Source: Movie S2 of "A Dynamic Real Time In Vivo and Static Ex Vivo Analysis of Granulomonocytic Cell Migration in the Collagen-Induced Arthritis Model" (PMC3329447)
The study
The authors use multi-photon microscopy in living, anaesthetised mice to follow neutrophils and monocytes (together, granulomonocytic cells, GMC) in joint tissue during collagen-induced arthritis (CIA), a model of rheumatoid arthritis, and combine this with analysis of tissue sections.

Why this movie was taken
It shows a C57BL/6 lysM-EGFP mouse with CIA, made by immunisation with type II collagen; Movie S1 is the healthy counterpart. Skin over a metatarsophalangeal joint of the paw was removed without opening the joint capsule. It is a 3D Imaris rendering in a gridded box: green spheres are software-placed markers of individual EGFP+ GMC, not cell shapes; the magenta surface is rendered from second harmonic generation of collagen structures. Z-stacks were taken every 5 min for 1 h (13 frames; clock at lower left). Scale bar 100 µm; imaged volumes were typically 775 × 775 × 250–300 µm.

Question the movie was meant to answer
How many GMC are present in the joint tissue of a mouse with CIA, where are they, and how, if at all, do their positions and number change over an hour?

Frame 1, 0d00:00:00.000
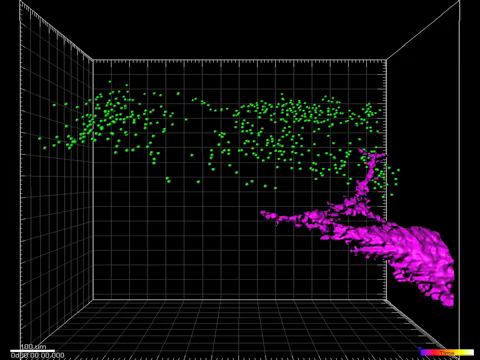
The inflamed joint already holds a large granulomonocytic infiltrate. At least 350 EGFP+ cells can be told apart at time zero, and overlap must hide others, so much of the recruitment probably happened before imaging began.

In lysM-EGFP mice the lysozyme M locus drives EGFP in neutrophils and monocytes/macrophages, and the identical markers cannot separate these types or show cell shape. A healthy synovium normally contains few such cells; the healthy counterpart movie opens with a single visible marker. In CIA, antibodies against type II collagen are known to form immune complexes and activate complement. The resulting C5a, leukotriene B4, chemokines and cytokines draw GMC out of postcapillary venules into synovial and periarticular tissue.

The cells are not spread evenly. They occupy a broad layer with two dense groups, separated by a sparser zone, which may reflect separate vascular or synovial niches, though no vessels are labelled. Most lie apart from the dense, ridged collagen mass, perhaps capsule, ligament or tendon; a smaller group sits around its thin upward strand, although overlap in projection does not prove contact. The empty region beyond the layer could be cell-poor tissue or joint space, or depth where EGFP is poorly detected.

The next hour tests whether these cells migrate, hold position, or change in number through entry and exit. One frame cannot tell.

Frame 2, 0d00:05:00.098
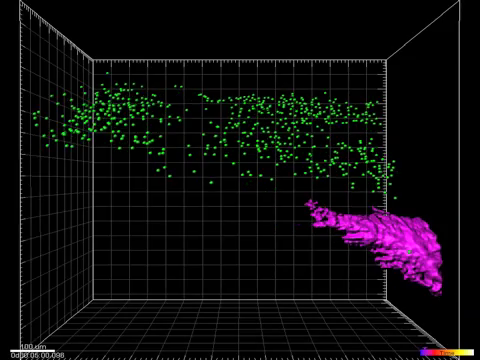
The joint keeps its large granulomonocytic infiltrate, with the same two dense groups and sparser zone between them. Both the marked GMC and the collagen mass move the same way by roughly 25-35 µm. Neutrophils and monocytes migrating on their own would not carry matrix with them, so this shared shift is probably the paw or tissue moving, or the stage drifting, rather than chemotaxis. Once it is allowed for, about half of the markers in both groups fall back within a few micrometres of where they were, far more than chance would give, so many cells kept their place in the tissue. The rest may have crawled, entered, left or been detected differently.

The infiltrate looks fuller, from about 350 to 400 distinguishable cells, with gains in both groups. Recruitment could add cells, but so could drift bringing others into the volume or a change in spot detection. One marker now overlies the collagen mass, which does not establish that a cell entered it.

The thin collagen strand is gone while the cells near it remain. Proteolysis would hardly clear fibres this fast; altered depth, orientation or surface threshold is likelier, so those cells need not belong to a strand-associated niche.

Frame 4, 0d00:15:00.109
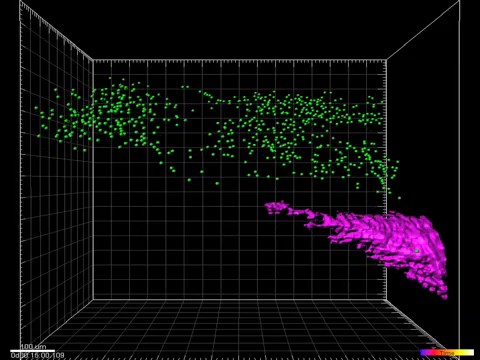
Many granulomonocytic cells in the near group are holding position rather than migrating through the joint, while marker numbers rise. Near the collagen, a distinctive outlying cell, a close pair and their neighbours keep nearly the same arrangement for 10 min. They barely move for the first 5 min, then shift together with the collagen by roughly 10-15 µm, probably through tissue movement or drift. After correcting for this, about 70% of the near group's markers reappear within a few micrometres at each 5 min step. LysM-EGFP neutrophils crossing infected subcutaneous tissue move at about 8 µm per minute (PMC2645696), which would have scrambled this pattern. The near cells may be adherent, retained by local signals or confined by matrix; the markers cannot tell which. Only a third to a half of the far group's markers realign, so its cells either move more or are detected less consistently.

The lone cell marker over the collagen travels with it, giving no sign of crawling or invasion. The count climbs from about 400 to 450, with gains in both groups. Entry of new cells would do this, but so would tissue drifting into the volume or better detection. The collagen's thin extension returns and reaches farther, supporting altered detection or orientation over proteolysis or rapid fibre growth.

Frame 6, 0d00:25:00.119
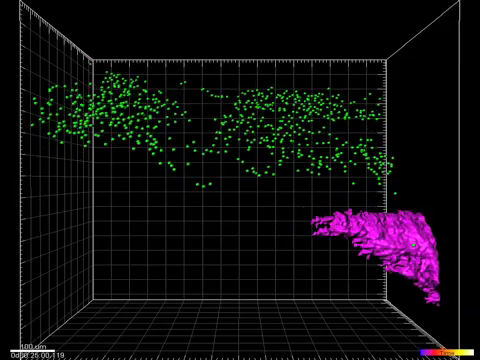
The far granulomonocytic group is filling while the near group mostly holds its place. The far group gains about a fifth, from roughly 155 to 190 distinguishable markers, and packs more evenly; the total rises little because the cluster beside the collagen thins by about a fifth. Recruitment into the far group is possible, but a slight tissue tilt could also bring one side into the imaged depth as the other leaves it.

The outlying cell near the collagen and the marker over it shift the same way by roughly 10-15 µm in 10 min, with little change in spacing, so this again looks like drift rather than chemotaxis. About two-thirds of near-group markers realign at each step, which fits retention by adhesion, matrix or local signals; only a third or so of far markers do.

The sparse zone's lowermost cells regroup into a row of three, against the shared shift. If these are the same cells, they crawled perhaps 2-3 µm per minute, plausible for interstitial GMC; but detection of different cells could give the same result.

The close pair used as a landmark is now a single marker. Departure, overlap or a missed spot would all fit. The collagen's extension has shortened again while its body broadens, favouring changing detection or tissue depth over remodelling.

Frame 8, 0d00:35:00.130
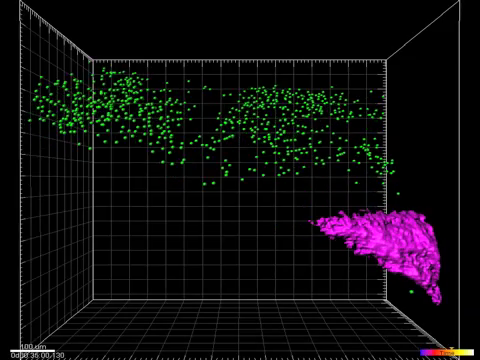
The far granulomonocytic group swells to roughly 215 distinguishable markers from about 190, while the near group and its collagen side lose some. Fresh entry could fill the far group, but the opposite change on the other side also suits a tilt or depth shift that exchanges which cells are imaged.

Beside the collagen, the outlying GMC and two of its nearest neighbours keep their spacing while all move about 7 µm the same way, mostly in the first 5 min. This again fits retained cells carried by tissue movement or drift, and 60-80% of the collagen-side markers realign closely. Only about a third of far markers do.

In the sparse zone the cells do not hold a pattern. The row of three gives way to a loose diagonal by 30 min, then a pair with a small cluster nearby. Interstitial crawling could do this, but so could spot turnover, so my 2-3 µm per minute estimate for that row is unsafe.

The lone marker over the collagen is missing at 30 min; by 35 min one appears past its lower edge, roughly 100-130 µm away. A single cell would need at least 10 µm per minute, possible for a neutrophil, but a different cell or false spot is equally plausible.

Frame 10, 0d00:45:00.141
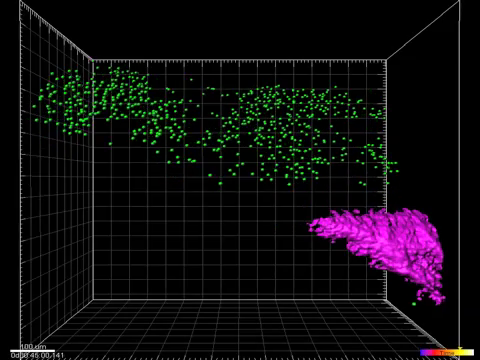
The infiltrate levels off at about 465-480 distinguishable markers, but its cells differ in stability. The GMC nearest the upper collagen edge keep their pattern, shifting together about 10 µm over 10 min, so they still look retained and tissue-borne: about 80% realign closely at each step. About half of the remaining near group does so and only a third of the far group, which fits more crawling there or less stable detection. The outlying cell I used as a landmark is missing from 40 min although its neighbours remain. It may have crawled off, left the imaged depth or fallen below spot detection.

The near group's lower margin fills in again, so its earlier thinning was not lasting loss. A short column of markers there at 40 min has broken up by 45 min. The far group's lower edge now thins and its count slips by just under a tenth, the first pause in its rise. Local crawling could redistribute cells like this, but so could unstable detection.

The lone marker below the collagen moves away from the group, roughly 10 µm and then 20 µm, while the collagen tip hardly moves. If it is one cell, that is about 3 µm per minute, plausible active migration.

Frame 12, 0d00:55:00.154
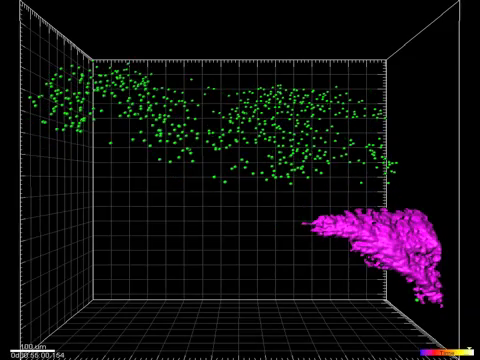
The far granulomonocytic group is losing marked cells while the near group largely keeps its numbers. Its lower interior opens first, by 50 min, and the gap widens by 55 min; the group falls by about 15%, from roughly 200 to 173 distinguishable markers. The few far markers that realign from one frame to the next become fewer still, so turnover or detection failure is greatest where the loss is.

Bulk drift is an unlikely cause, since isolated cells beside both groups and most of the collagen barely shift. GMC may be crawling out of the imaged volume or re-entering vessels, but neither route is visible. Local focus change or EGFP dimming below spot detection could also do this. Uniform bleaching should have thinned both groups if they were equally bright, but a deeper or dimmer far group would cross the threshold first.

The GMC nearest the collagen still look retained. The lone marker reverses, moving about 10 µm back to the collagen's lower edge at roughly 1 µm per minute. If it is one cell, this suggests wandering or positional jitter rather than sustained directed migration.

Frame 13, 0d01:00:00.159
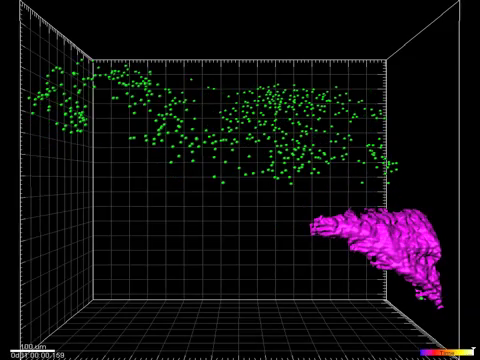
The far granulomonocytic group thins again, with about 15% more of its markers gone, while the near group stays dense. The remaining far GMC lie in looser bands and small clumps around widening gaps, and the group's lowest outlying cell has disappeared. Isolated cells between and below the groups barely move, so bulk drift again fails to explain this. Egress, crawling out of the volume or local clustering are possible, but no route is visible. The collagen tip also loses a fine spike within 5 min, too fast for likely remodelling, though the body keeps its texture. Signal detection can therefore fluctuate, and some cells may simply be undetected.

The lone marker moves roughly 10 µm farther onto the collagen's lower edge, about 2 µm per minute if it is one cell, which fits slow crawling.

Over the hour, this arthritic joint keeps a large infiltrate. Its near side is mostly retained, whereas the far group rises from about 120 distinguishable markers to nearly 220 by 35 min and then falls to about 150. Whether cells entered and left, or came in and out of detection, remains open.

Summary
GMC (neutrophils and monocytes) enter an arthritic joint from vessels and can then crawl, lodge or leave. In CIA, immune complexes, complement and chemokines are known to drive their entry; none of these is visible here.

At 0 min the infiltrate is already large, with at least 350 marked cells in two dense groups, mostly apart from the collagen. The group farther from the collagen then fills steadily, from about 120 distinguishable markers to nearly 220 by 35 min. Tissue shift or improved detection could explain this as well as recruitment.

GMC nearest the collagen that stay visible largely keep their arrangement from 5 to 60 min, so they look retained, although their number falls from about 57 to 37 between 15 and 35 min. Cells in the sparse zone rearrange between 15 and 35 min, which may be slow crawling. From 35 to 60 min, most plainly after 45 min, the far group loses about a third of its markers while the near group stays dense. Exit, movement out of the volume and failed detection all remain possible. The fluctuating collagen surface probably reflects changing signal or depth rather than remodelling.

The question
The movie answers partly. It clearly shows several hundred GMC throughout the hour, in a broad two-group layer mostly separate from the collagen. After the shared tissue shift is removed, close realignment from one frame to the next is commonest beside the collagen (usually 60-90%), intermediate in the near group (about 70% early, 50% late) and lowest in the far group (about 30-50%, against roughly 12% by chance).

The number of distinguishable markers rises from about 350 to a peak near 490 at 30 min, then falls to roughly 400 at 60 min, still above the start. Overlap makes these minimum counts. The changes come mainly from the far group. Without tracks, vessels or cell shapes, the movie cannot separate recruitment and egress from drift or spot detection, or measure individual speeds reliably. The healthy counterpart, Movie S1, shows only one visible marker at the start and about eight at the end. That supports a large disease difference, although it is one animal and collagen there may hide some cells.

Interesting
1. The far GMC group nearly doubles and then thins, while the near group changes much less. This could be a wave of local entry followed by egress. I am confident that marker number changes, but unsure that cell number does. Raw stacks with labelled vessels and a photoconvertible GMC reporter could test this.

2. Between 15 and 35 min the far group gains markers while the collagen side loses them, with no visible traffic between them. Swelling or tissue tilt could lift one side into the imaged depth and move the other out. My confidence is low to moderate. Fixed beads and a vascular-leak tracer would separate deformation from drift and oedema.

3. GMC beside the collagen keep their pattern while far and sparse-zone cells do not. Linking markers step by step from 5 to 60 min retains roughly 30-40% beside the collagen and in the upper near group, but only about 2% in the far group. Adhesion, matrix confinement or different neutrophil and monocyte proportions could produce such niches, and poorer detection could exaggerate the contrast. I am moderately confident of the local stability, but not of its cause. Imaging every 30 s with Ly6G and monocyte labels, then blocking integrins, would test it.

